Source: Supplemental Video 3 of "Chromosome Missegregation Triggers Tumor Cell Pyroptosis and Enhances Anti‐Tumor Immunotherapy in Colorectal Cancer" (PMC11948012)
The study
The authors change the level of the transcription factor YY2 in colorectal cancer cells and examine chromosome segregation, cell fate and the response of immune cells.

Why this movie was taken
It belongs to a pair comparing the fate of control cells and YY2-overexpressing cells. According to its caption number, this one shows human HCT116 cells transfected with the empty vector pcCon (pcEF9-Puro), the control; file numbering leaves a small doubt that it could be the YY2-overexpressing partner. Cells were selected with puromycin and imaged live at 37 °C, 5% CO2, in medium containing propidium iodide (PI, 20 µg/mL), which enters cells with damaged membranes. The two frames seen are single-panel greyscale transmitted-light images that look like phase contrast; no separate PI colour is evident in them. There are 26 frames; the printed clock runs from 00:00 to 02:05, read as hours:minutes because the methods give one image every 5 min. No scale bar is visible.

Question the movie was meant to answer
Do the cells change in shape, membrane integrity or PI staining over about two hours, and if so, how?

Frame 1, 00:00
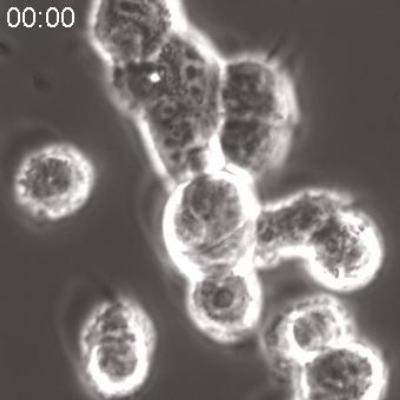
These are HCT116 cells, a human colorectal carcinoma line that grows as epithelial islands, its cells held to each other by cadherin junctions and to the dish by integrins. The study listed this movie as the empty-vector control of a pyroptosis pair, so it asks whether control cells keep their membranes intact. In pyroptosis gasdermin pores let water in; HCT116 cells elsewhere swell and push out large bubbles (PMC6389936), and PI reaches the nucleic acids. Apoptosis would instead bring shrinkage and vigorous blebbing first. In the paired YY2-overexpressing movie a dying cell already carries PI fluorescence, overlaid on the same kind of transmitted-light image.

At the start no cell here shows PI or a bubble, which argues for intact membranes. Several cells in the upper cluster are flattened, with dense, granular cytoplasm. Two of them share a straight border and look like a matched pair, perhaps recent sisters. Others are rounded and thick, and a few sit alone. Rounding could mean mitosis, weak attachment, puromycin stress or early death; the bright round cell holds a ring-like body, probably a nucleolus, which favours interphase for now. The central cell and parts of two lower ones have smoother, paler domes, which may be swollen membrane or simply overlapping cells.

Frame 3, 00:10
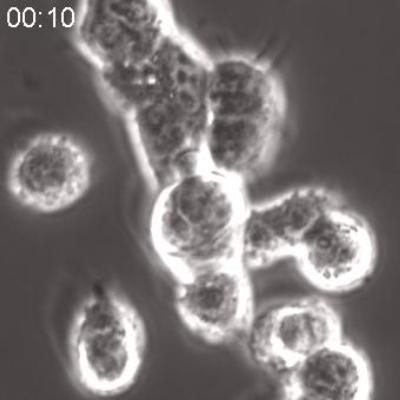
The cells are still actively reshaping their borders, with no sign of lysis over these ten minutes. The small cell below the central one changes most: it is round until 00:05, then becomes angular by 00:10 and draws out a corner toward the lower neighbours. That is probably actin-driven protrusion and new adhesion, although tension from the adjoining cell could also pull it. The isolated cell at the side loses some of its halo and looks slightly broader while its neighbours' halos stay strong, so it may be flattening; a small shift in its height could look similar. The single cell below it keeps a narrow tip, perhaps an attachment point, while its contents rearrange.

The central cell keeps its size and internal folds, which weakens the idea that its pale dome is actively swelling and fits overlapping cells better. No cell shows sustained vigorous blebbing, loses its dense contents or takes up visible PI.

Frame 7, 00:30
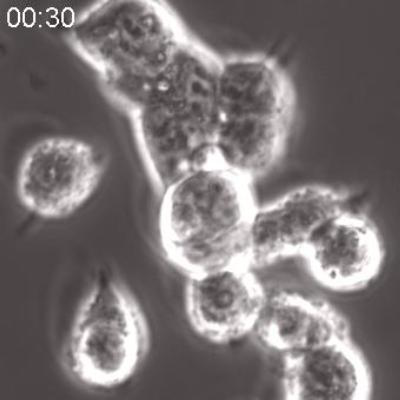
The cells are probing and pulling on their attachments, but few of these extensions become lasting spreading. The small cell below the central one loses its corner by 00:20 and is compact and round by 00:30, so my earlier suggestion of new adhesion there was at best a brief hold; cortical actomyosin tension probably pulled it in. A round dark body, probably a nucleolus, is clearer inside it, which argues against mitosis.

The bright round cell does the reverse. Its ring-like body is plain through 00:15, blurs at 00:20 and cannot be found from 00:25, while the small cell's stays visible, so a focus change across the field is unlikely. Mammalian cells dismantle the nucleolus as they enter mitosis (PMC3347620), so this already rounded cell may be doing so; a rotating nucleus could also hide the ring.

The isolated cell puts out a point at 00:15, replaces it at 00:20 with a thin process on the opposite side, and has both by 00:30. Below it, the single cell tapers into a teardrop, its two-lobed contents gathering at the broad end, as expected if its tip stays anchored while the body contracts. The central cell shows a smooth pale patch from 00:25, possibly a bleb or overlapping membrane. No cell lyses or takes up visible PI.

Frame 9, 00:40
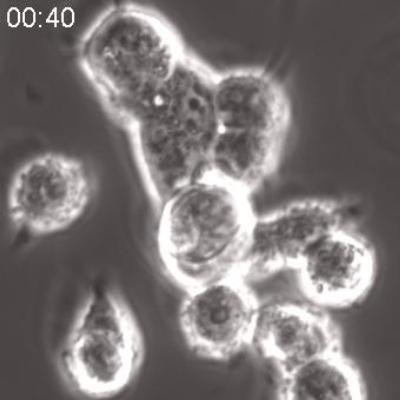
The end cell of the upper cluster is pulling in and rounding up. Its angular outer corner retracts by 00:40, and its granular contents draw into a compact body with a thin, paler margin around it and a sharper edge against its neighbour. Probably its cortex is contracting as it loosens its hold on the dish; early mitotic rounding or stress could also do this, and I see no condensed chromosomes to decide.

In the central cell, the oblique folds become a smooth arc under a rounded inner body, leaving a pale crescent outside it. This fits one cell lying over or pressed into another. Entosis, in which one epithelial cell pushes inside its neighbour, is possible but unproven; a large vacuole or bleb could look similar.

The isolated cell loses one of its two points and keeps the other, while the teardrop cell stays anchored by its tip. The small cell remains round, its presumed nucleolus still visible. No cell visibly lyses.

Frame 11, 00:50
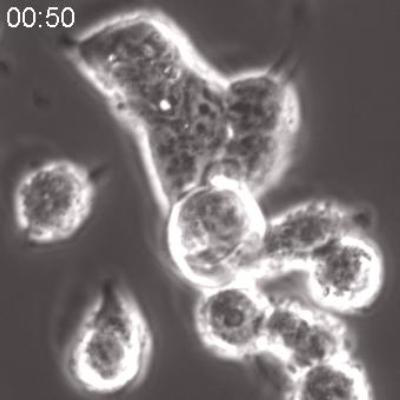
The end cell of the upper cluster reverses its rounding and spreads again. By 00:45 it draws out a pointed outer corner, and by 00:50 its granular contents fill an angular, flattened body with no pale margin. Actin-driven protrusion gripping the dish probably outweighs cortical contraction here. This makes my earlier suggestion of mitotic rounding unlikely and shows that the cell still controls its shape. Its neighbour keeps two dark round bodies, probably nucleoli of an interphase nucleus.

The lower cell beside the small round one pushes a lobe toward it at 00:45, then lengthens as its dense contents separate into several lobes. A broad protrusion or bleb filling with cytoplasm could do this; apoptotic fragmentation is possible, but nothing detaches.

The isolated cell swaps its point for one on the opposite side, so its attachments remain transient. The central cell keeps its inner arc without enlarging, still fitting overlap or engulfment. No lysis is visible.

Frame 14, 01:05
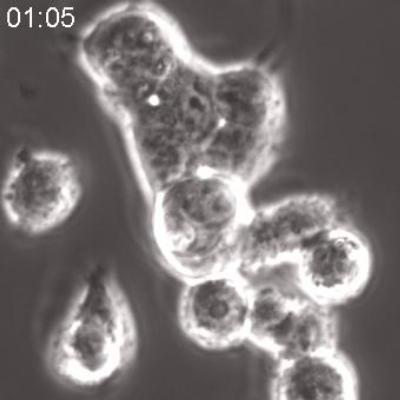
The end cell of the upper cluster repeats its contract-and-respread cycle. It holds its pointed corner through 00:55, rounds up with a pale margin at 01:00, and by 01:05 its granular contents again fill a broader, slightly angular edge. Two such rounds within about half an hour suggest contraction alternating with protrusion on a weak grip. The reversibility argues against a dying cell, although it does not prove an intact membrane.

The lower cell beside the small round one keeps changing: its dense lobes are distinct at 00:55, partly merge at 01:00, then separate as the cell broadens. Because they regroup and nothing detaches, shifting cytoplasm or blebs fit better than apoptotic fragmentation.

A small round body between the upper cluster and the central cell fades by 01:05, perhaps a retracting bleb or a change in focus. The central cell's inner arc also becomes less clear without enlargement, leaving engulfment unproven. The isolated cell again relocates its point, while the teardrop cell keeps its tip. No lysis is visible.

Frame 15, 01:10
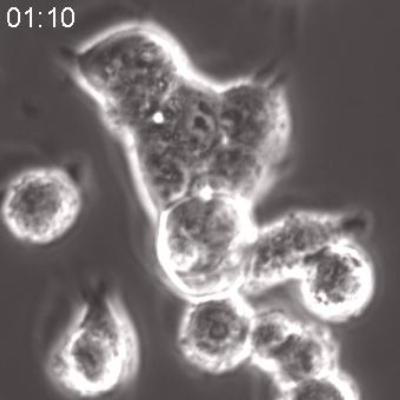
The elongated cell between the central cell and the bright round cell is reaching outward again. Its free end was blunt at 01:05, and by 01:10 it tapers into a dark, halo-free tip extending past the round cell, like the tips it showed at 00:35 and 00:50. This is probably a flat, actin-rich protrusion that repeatedly grips the dish and lets go, with the other end still held against the central cell. The end cell of the upper cluster also draws out its outer corner into a similar tip, continuing the respreading that began by 01:05. Two cells extending at once suggests working cytoskeletons.

The isolated cell again loses one point and forms another on its opposite shoulder, while the teardrop cell's anchored tip broadens and seems to split. In the lower lobed cell, the larger lobes partly merge again, which further weakens apoptotic fragmentation.

The small round body beside the central cell is visible again, so its fading at 01:05 was not a lasting retraction; a cycling bleb or changing focus remains possible. No cell lyses or takes up visible PI.

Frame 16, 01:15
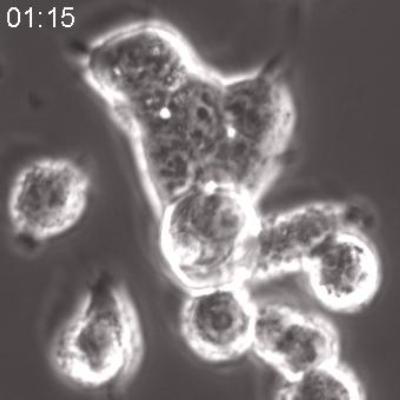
The lower lobed cell is drawing its separate lobes back into one body. At 01:10 a small round lobe still bulged toward the small round cell; by 01:15 its outline is nearly a smooth oval, with the contents of that lobe spread against the larger dense mass. Cortical tension probably pulled a bleb or broad protrusion back in. A lobe taken back without anything detaching is further evidence against apoptotic fragmentation, although a rotating cell could look similar.

The elongated cell holds its reach without gaining ground: its tip keeps its place relative to the bright round cell but looks fainter and divided, as if the grip is being remodelled. The isolated cell again trades one point for another on its opposite side, and the teardrop cell's split tip narrows to one.

In the central cell, the inner arc is clear again and a rounded body with a darker centre shows beside it. This could be a nucleus with its nucleolus, in this cell or an overlapping one; engulfment remains unproven. No lysis is visible.

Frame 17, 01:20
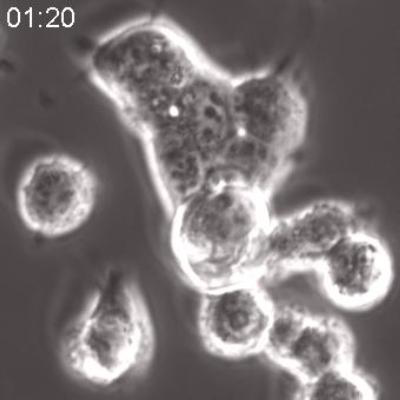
The elongated cell gives up its reach and redistributes its contents. At 01:15 its granular cytoplasm formed one broad column from the central cell to a dark, gripping tip. By 01:20 that tip has nearly gone, most of the contents bulge into a rounded outer body, and a narrower part with a smaller dark mass still joins it to the central cell. Probably the adhesion at the tip let go and cortical contraction squeezed cytoplasm along the cell; a change in height could exaggerate the narrowing, and I see no evidence that this is division.

The lower lobed cell shows its small round lobe again, so the smoothing at 01:15 was temporary, as expected of a bleb or protrusion that cycles. The isolated cell loses most of its point and is rounder.

The central cell keeps its size and pale patch. Its nucleus-like body is less sharp but still has its dark centre, in the same place as at 00:05 to 00:35; that persistence favours a nucleus with a nucleolus, though whether it belongs to this cell or an overlapping one is open. The upper cluster stays flat, with its tips anchored. No lysis is visible.

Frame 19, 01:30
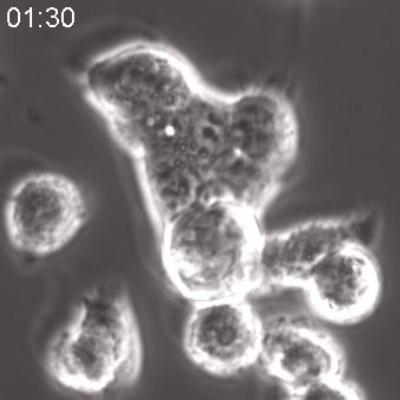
The elongated cell re-establishes its reach. A dark, halo-free tip reappears beyond the bright round cell at 01:25 and becomes a wider wedge by 01:30, while granular cytoplasm evens out along the cell and its narrowing disappears. Actin-driven protrusion has probably regained a grip, so the earlier retreat was temporary, which further weakens division as an explanation for the narrowing.

The cell at the opposite end of the upper cluster, the upper member of the straight-bordered pair, now pulls in: its outer corner is drawn out at 01:25 but rounded by 01:30, with fine streaks beyond it that may be retraction fibres still holding the dish. The end cell that contracted at 00:40 and 01:00 stays angular. Contraction in one end cell while the other holds suggests local, cell-by-cell control of adhesion and tension.

The bright round cell shows a narrow dark bar across its middle, clearest at 01:25 and blurred at 01:30. After the loss of its ring-like body, this could be a metaphase plate seen edge-on, but aligned granules could imitate one.

The teardrop cell broadens its tip into a blunt, ragged front that fills with cytoplasm, probably gaining attachment area. The lower lobed cell again draws toward a single oval. The central cell does not enlarge, and no lysis is visible.

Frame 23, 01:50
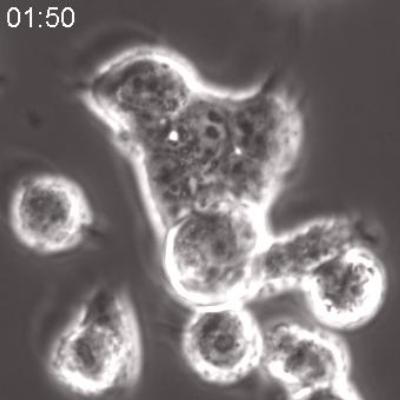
The two end cells of the upper cluster now behave differently. The one that rounded at 01:30 respreads at once: its corner is back by 01:35, sharpens by 01:40 and holds. Actin-driven protrusion has probably won again over cortical tension. The end cell that contracted at 00:40 and 01:00 stays flat until 01:40, then gathers its granular contents into a compact oval by 01:50 while keeping its outer edge and fine tip spread. That could be local contraction, or a nucleus coming into view.

The cluster is also closing onto the central cell. The bright halo between them, a sign of steep edges, has shrunk to a trace by 01:50 while the central cell's free side keeps most of its halo, so the two surfaces are probably pressing together or overlapping. The central cell loses its inner arc and shows a dark spot, perhaps a nucleolus, without enlarging; folded or overlapping membrane fits better than engulfment.

The teardrop cell's broad front narrows to a point by 01:35, so it was not a lasting gain in attachment. The elongated cell's wedge thins to a ragged remnant. The isolated cell puts a thin tip toward the cluster from 01:40. The bright round cell shows its dark bar again at 01:35 and 01:50 at much the same tilt, which strengthens the metaphase reading a little; I see no anaphase. No cell lyses or takes up visible PI.

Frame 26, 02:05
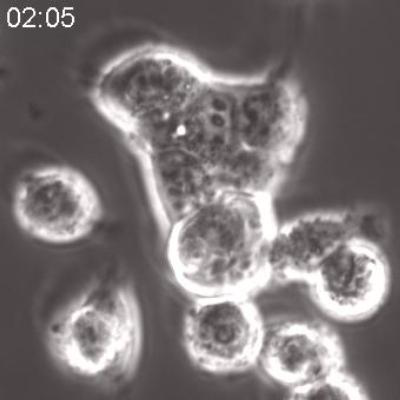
The flat cells of the upper cluster stay spread while the rounded cells keep contracting and reshaping. The end cell that gathered its contents into an oval loosens them again by 02:05, so that contraction was brief; it keeps its outer point through 02:00, then pulls it in to a blunter edge. The opposite end cell keeps its corner. Between them, the neighbour still shows two dark, nucleolus-like bodies, and its border with the opposite end cell sharpens, consistent with an interphase cell in intact contact. Fine bright ridges cross the narrowed gap to the central cell by 02:00, probably folds where the surfaces press together.

The bright round cell's bar is clearest at 02:05, long, dark and slightly curved. It fits a metaphase plate, yet no anaphase has begun about 100 minutes after the ring-like body was lost.

The lower lobed cell becomes compact and round, probably under cortical tension. The teardrop cell draws its contents into a smaller body inside a broad, thin margin, perhaps cell-body contraction on a spread edge; shrinkage from stress is another possibility. The isolated cell widens into an oval while keeping its tip toward the cluster.

The central cell's dark spot blurs and folded arcs return without enlargement. Over the whole movie no cell lyses, swells into a bubble or takes up visible PI, which argues that membranes stayed intact while the cytoskeleton stayed active.

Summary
HCT116 cells balance actin-driven protrusion and adhesion against actomyosin tension that rounds them up. Those forces are inferred here from shape. The upper cluster stays joined and mostly flat from 00:00 to 02:05, one member keeping nucleolus-like bodies as expected in interphase. One end cell rounds at 00:40 and 01:00; the cell at the opposite end rounds at 01:30. Each respreads within about five minutes, so the rounding is reversible. The cluster also closes onto the central cell: the bright halo between them nearly vanishes over the movie, while the halo on the central cell's free side loses only about a quarter.

Weakly spread cells reach without settling. The isolated cell trades one point for another, holding the longest for about 25 minutes. The elongated cell shows a dark tip at times from about 00:30, blunts by 01:05, reaches again at 01:10, largely loses the tip at 01:20 and regains it by 01:30. The lower lobed cell forms lobes from 00:45, partly merges them several times and is compact by 02:05, with no fragments detaching. The tapered cell holds an anchored tip from 00:30, then gathers its body inside a broad thin margin by 02:05. The central cell rearranges its folds without obvious swelling. The bright round cell may enter mitosis, but no cell reaches anaphase or lyses.

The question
Cell shape clearly changes, but mostly by reversible contraction, protrusion and lobing: compare the first end cell at 00:40, 00:50, 01:00 and 01:10, and the lower lobed cell at 01:10, 01:20 and 02:05. The tapered cell's late change has no visible reversal before the movie ends.

Membranes appear to stay intact. No cell balloons, loses its dense contents or shows PI in any frame. This absence carries weight because the paired YY2-overexpressing movie, with the same format and timing, shows PI laid over the transmitted-light image: one cell there carries it from 00:00 and brightens while a pale balloon grows from its side by about 00:40 to 02:05. That assumes the PI overlay was made the same way here. Weak staining or small leaks could still be missed. The authors list this movie as the empty-vector control of that pyroptosis pair, and its lack of dying cells fits. One field of each condition shows the contrast but not how common it is.

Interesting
The bright round cell loses a ring-like, probably nucleolar body between 00:15 and 00:25, while the small cell keeps its own. A dark bar then shows across it, clearest at 01:25, 01:35 and 02:05. I read this as probable mitosis with a metaphase plate, with low to moderate confidence, since the bar blurs in some frames. If right, about 100 minutes pass without anaphase, whereas the control cell in the study's chromosome movie splits its chromosomes by 00:30. Delayed anaphase in a control cell could reflect checkpoint activity, puromycin or light stress. H2B-GFP imaging and phospho-histone H3 would test it.

The central cell has a rounded inner body beneath a crescent at 00:40, and a nucleus-like body with a dark centre in many frames. It could be early or failed entosis, overlapping cells or a vacuole. My confidence in entosis is low. Confocal stacks with membrane dye, E-cadherin and a lysosomal marker, with and without a ROCK inhibitor, would test it.

The small cell beneath the central one stays mostly round while keeping a nucleolus-like body from 00:00 to 02:05. This suggests interphase rounding from weak adhesion or puromycin stress, with moderate confidence. Fibrillarin and paxillin staining, plus plating on fibronectin with and without puromycin, would test it.

